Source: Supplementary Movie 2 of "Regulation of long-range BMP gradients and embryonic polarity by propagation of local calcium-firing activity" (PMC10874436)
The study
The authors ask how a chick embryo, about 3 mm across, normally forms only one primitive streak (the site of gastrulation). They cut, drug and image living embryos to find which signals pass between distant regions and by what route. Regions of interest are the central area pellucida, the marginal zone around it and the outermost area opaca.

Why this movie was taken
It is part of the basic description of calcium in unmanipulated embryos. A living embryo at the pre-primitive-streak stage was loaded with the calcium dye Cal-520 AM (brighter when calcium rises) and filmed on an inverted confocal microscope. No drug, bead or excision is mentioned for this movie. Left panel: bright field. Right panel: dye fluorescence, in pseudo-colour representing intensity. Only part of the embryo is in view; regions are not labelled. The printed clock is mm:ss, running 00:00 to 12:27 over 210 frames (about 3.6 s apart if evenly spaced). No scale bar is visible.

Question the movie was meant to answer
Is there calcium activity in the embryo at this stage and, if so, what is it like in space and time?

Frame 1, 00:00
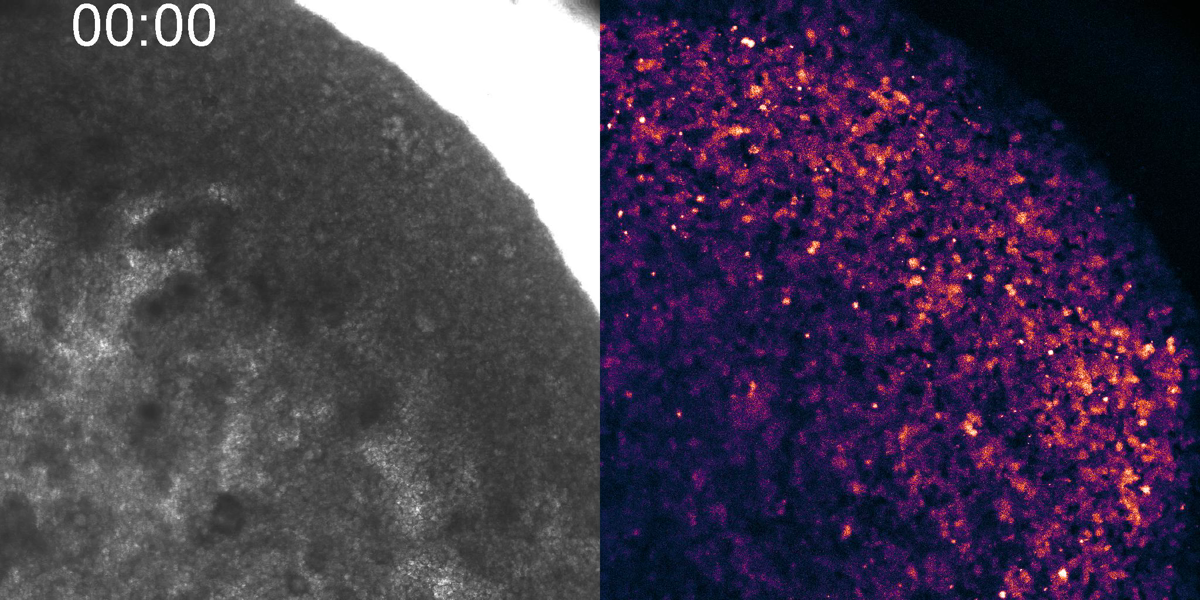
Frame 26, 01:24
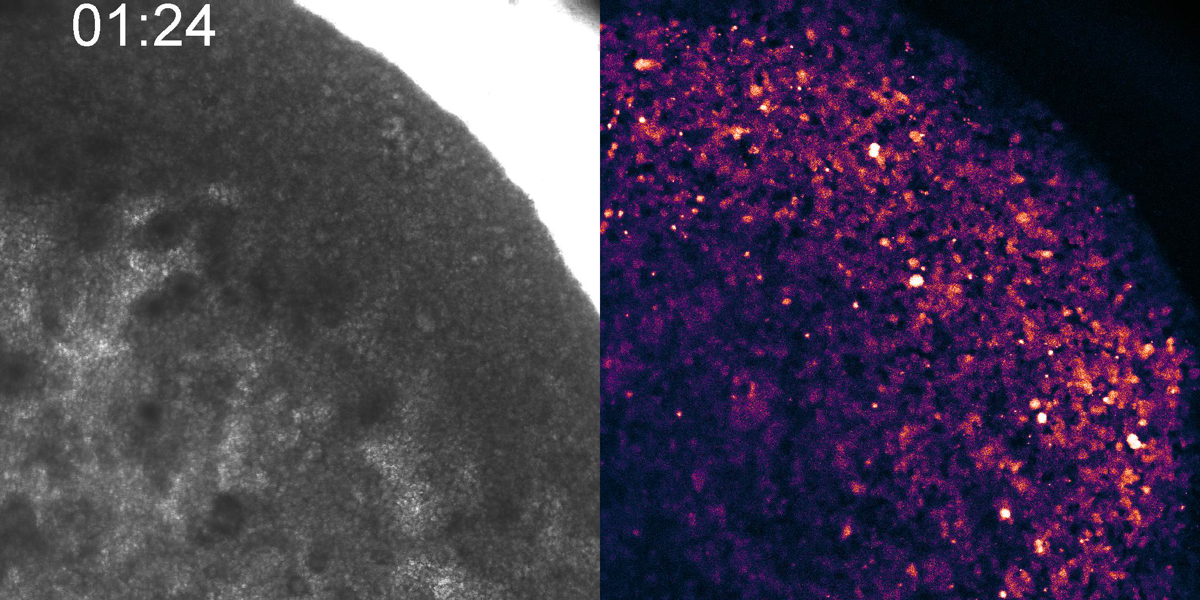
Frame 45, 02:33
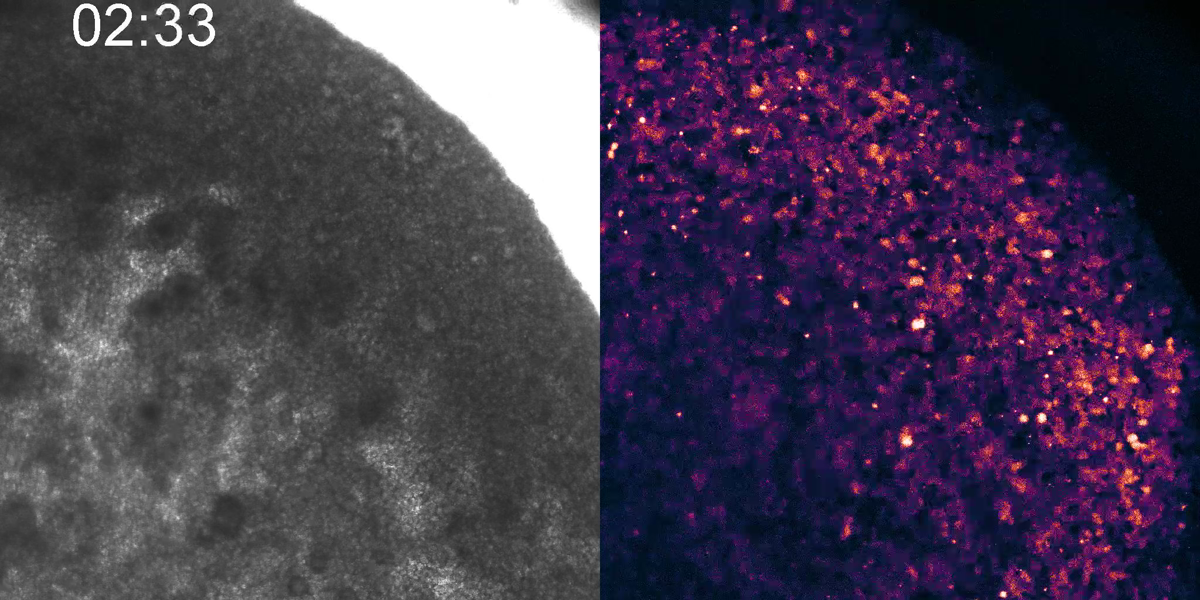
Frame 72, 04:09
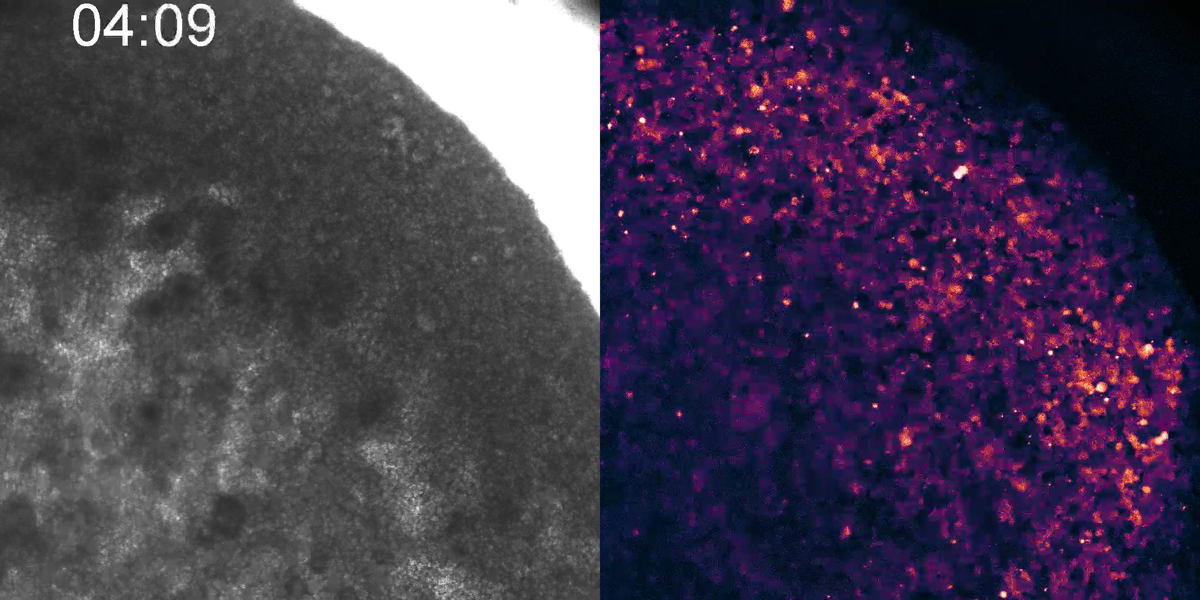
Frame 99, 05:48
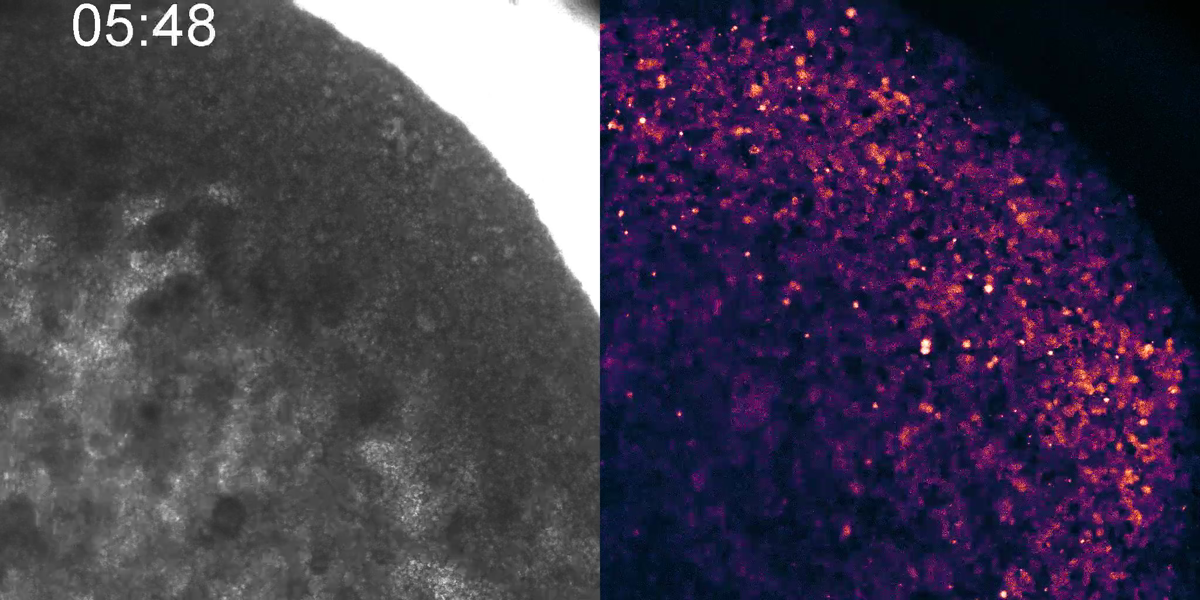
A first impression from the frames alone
One round cell fires, then a side-by-side pair fires at its place about seven minutes later, and one pair re-fires along the same axis. Seen: a large round cell is bright from about 00:00-00:15, looks two-lobed as it fades (about 02:00-02:20), and its place fires as a clear doublet from about 07:10 to 09:10. A lateral single that lights at about 00:45 is replaced by a doublet at about 08:30. The outermost lateral pair (about 00:54-02:42) re-fires at 07:45-09:00 with the same oblique axis and looks longer. Known: calcium signals accompany mitosis and cytokinesis in several embryos and cell lines. Inference: one transient may accompany mitotic rounding or furrowing and a second a late step in the daughters, such as abscission, re-flattening or re-adhesion. That would make part of the 'spontaneous' activity a two-beat division signature. The conserved axis is the strongest clue, because unrelated neighbours need not keep it. Saturation could hide two cells in the first event.

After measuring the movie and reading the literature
Some chick cell sites flash twice, minutes apart
In one early chick embryo, eleven places flashed with calcium twice, in ten of them six to eight minutes apart, and in eight the second flash filled an elongated shape like two cells side by side, which may mean that these cells had just divided, although nothing in the movie marks division.

No marker of division is present and no second embryo could be tested, so that part is inference. What can be measured is the flashing.

In this dye-loaded chick embryo the mid-band cell is round at frame 13, and a side-by-side pair flashes there at frame 135, 7.3 min later. The lateral cell does the same after 7.7 min with almost no clipping. The outermost site is already bilobed at its first flash and repeats after 6.9 min, longer and narrower, its axis 16 degrees away. All three flagged sites therefore refire. However, the two-lobed fading of the mid-band cell is seen by eye only; the measured outline stays round.

An automatic search gave eleven credible repeating sites. Ten repeat at 6.0-7.7 min and one at 10.4. The second flash is narrower in ten, elongated in eight and slower to rise in nine, and the axis stays within 18 degrees in eight of nine that could be compared. Only two of the eleven go strictly from round to doublet. Same-site repeats in the 100-140 frame window number 19 against 7.9 expected. Large early flashes recur in six of seven, smaller ones in two of fifteen, but the size cut was made after looking, and at a stricter height the difference is borderline (p=0.054).

The best reading is that most of these are dividing cells flashing once near furrowing and again as a new pair. I put the second beat in sisters at 0.6. The main rival is a fixed pair of neighbours refiring together, which would also keep its axis. Five of twelve late bright doublets have no earlier flash, and one large bilobed flash at the start never repeats. A doublet alone does not prove sisters. What the second flash accompanies is untested.

Fig. 2a shows this field as a single projection, and Supplementary Figs 4 and 5 show another embryo and tracking rules. A reviewer had noted that many firing cells in this movie seem to divide, and the authors had not checked thoroughly. The nearest opened paper is a review describing furrowing and zipping waves in fish eggs and two spikes in yeast division. What remains new is a candidate chick case with a delay, in one embryo.

If right, some bright repeat firing counted as spontaneous activity is division; how much was not measured. Calcium imaging with chromatin and membrane reporters would decide.

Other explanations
1. Two neighbouring, possibly coupled, non-sister cells that refire together. FOR: in 9 of 11 the first flash is not strictly round-to-doublet, and 5 of 12 late doublets lack an earlier flash. A kept axis is also expected from a fixed pair of neighbours. AGAINST: narrowing in 10 of 11, slower second rise in 9 of 11, and two clear round-to-doublet cases. About 0.2.
2. A minority of cells oscillating with a period near 7 min. FOR: stereotyped interval; only two beats fit in 12.5 min. AGAINST: 13 of 15 smaller bright flashes do not recur; shape and rise differ between beats. About 0.1, overlapping with rival 1.
3. Saturation hiding two cells in the first flash. Possible at the mid-band cell (34% clipped); not at (404,434), 1% clipped. About 0.04 as a general account.
4. Chance overlap of sites. Shuffles and shifted positions speak against it. About 0.02.
5. Dye or focus change as a cell rounds, without calcium. Cal-520 is single-wavelength, so not excluded; the rise in 2-4 frames at several sites and the return to baseline speak against it. About 0.05.
6. Dying or extruding cells: return to baseline and refiring speak against it. About 0.03.

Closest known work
NEAREST, opened at passages: PMC12028594, a review. Same: two calcium rises per division, a furrowing wave then a zipping wave at daughter separation in animal (fish) eggs, and constriction then separation spikes in fission yeast. Left as new: a candidate two-flash sequence in early chick, with a 6.0-7.7 min delay at 10 of 11 sites in one embryo, and with division inferred only.
Others:
- PMC10751931 (opened at passages): zebrafish forerunner cells; a nuclear calcium flux precedes rounding and division by 12.2 +/- 3.86 min (9 of 10 cells). Differs: before division; no later beat in the passages read.
- PMC9247304 (opened at passages): review; proposes focal calcium signals, including one at the midbody, largely in cell lines.
- PMC12173237 (abstract only): calcium waves at blastula cleavage furrows in zebrafish.
- PMC4510484 (abstract only): single-cell spikes in the Drosophila gastrula.
- PMC10874436 (source, opened): see above.
The search covers open-access titles and abstracts only, so absence in chick is weak evidence.

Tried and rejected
TESTS THE CLAIM NEEDS
- Chromatin or membrane marker aligned to anaphase: cannot be run here.
- Lineage of the pair: cannot be run here.
- A second embryo: tried in movie 3, not usable.
- Bright-field rounding at each site: not measured.
- Chance, shifted positions, saturation, drift: run.
WENT AGAINST
- Half-height outline of the mid-band cell does not show the bilobed fading.
- Strict round-to-doublet in 2 of 11 only.
- AR falls in 3 of 11; the long axis does not lengthen in 5 of 11; rise faster in 2 of 11; second flash single-lobed in 3 of 11.
- Late bright doublets: 5 of 12 have no earlier flash above 100: (339,451), (187,354), (394,331), (323,520), (396,555). Of the 8 slow-rising ones 6 have it, of the 4 fast-rising ones 1.
- Size test p=0.054 at the stricter height; (149,274) recurs only at 175 frames.
- Including early flashes whose onset was cut off, large ones recur in 7 of 9: (131,126) does, weakly, and (428,370) does not.
- The smaller class is not clean: (404,434) and (397,511) recur.
- Large round flashes at frames 182 and 187 are too late to follow.
REJECTED: every bright cell as a 7 min oscillator; doublet shape alone as proof of sisters; abscission as a supported cause; (261,312) as a pair.

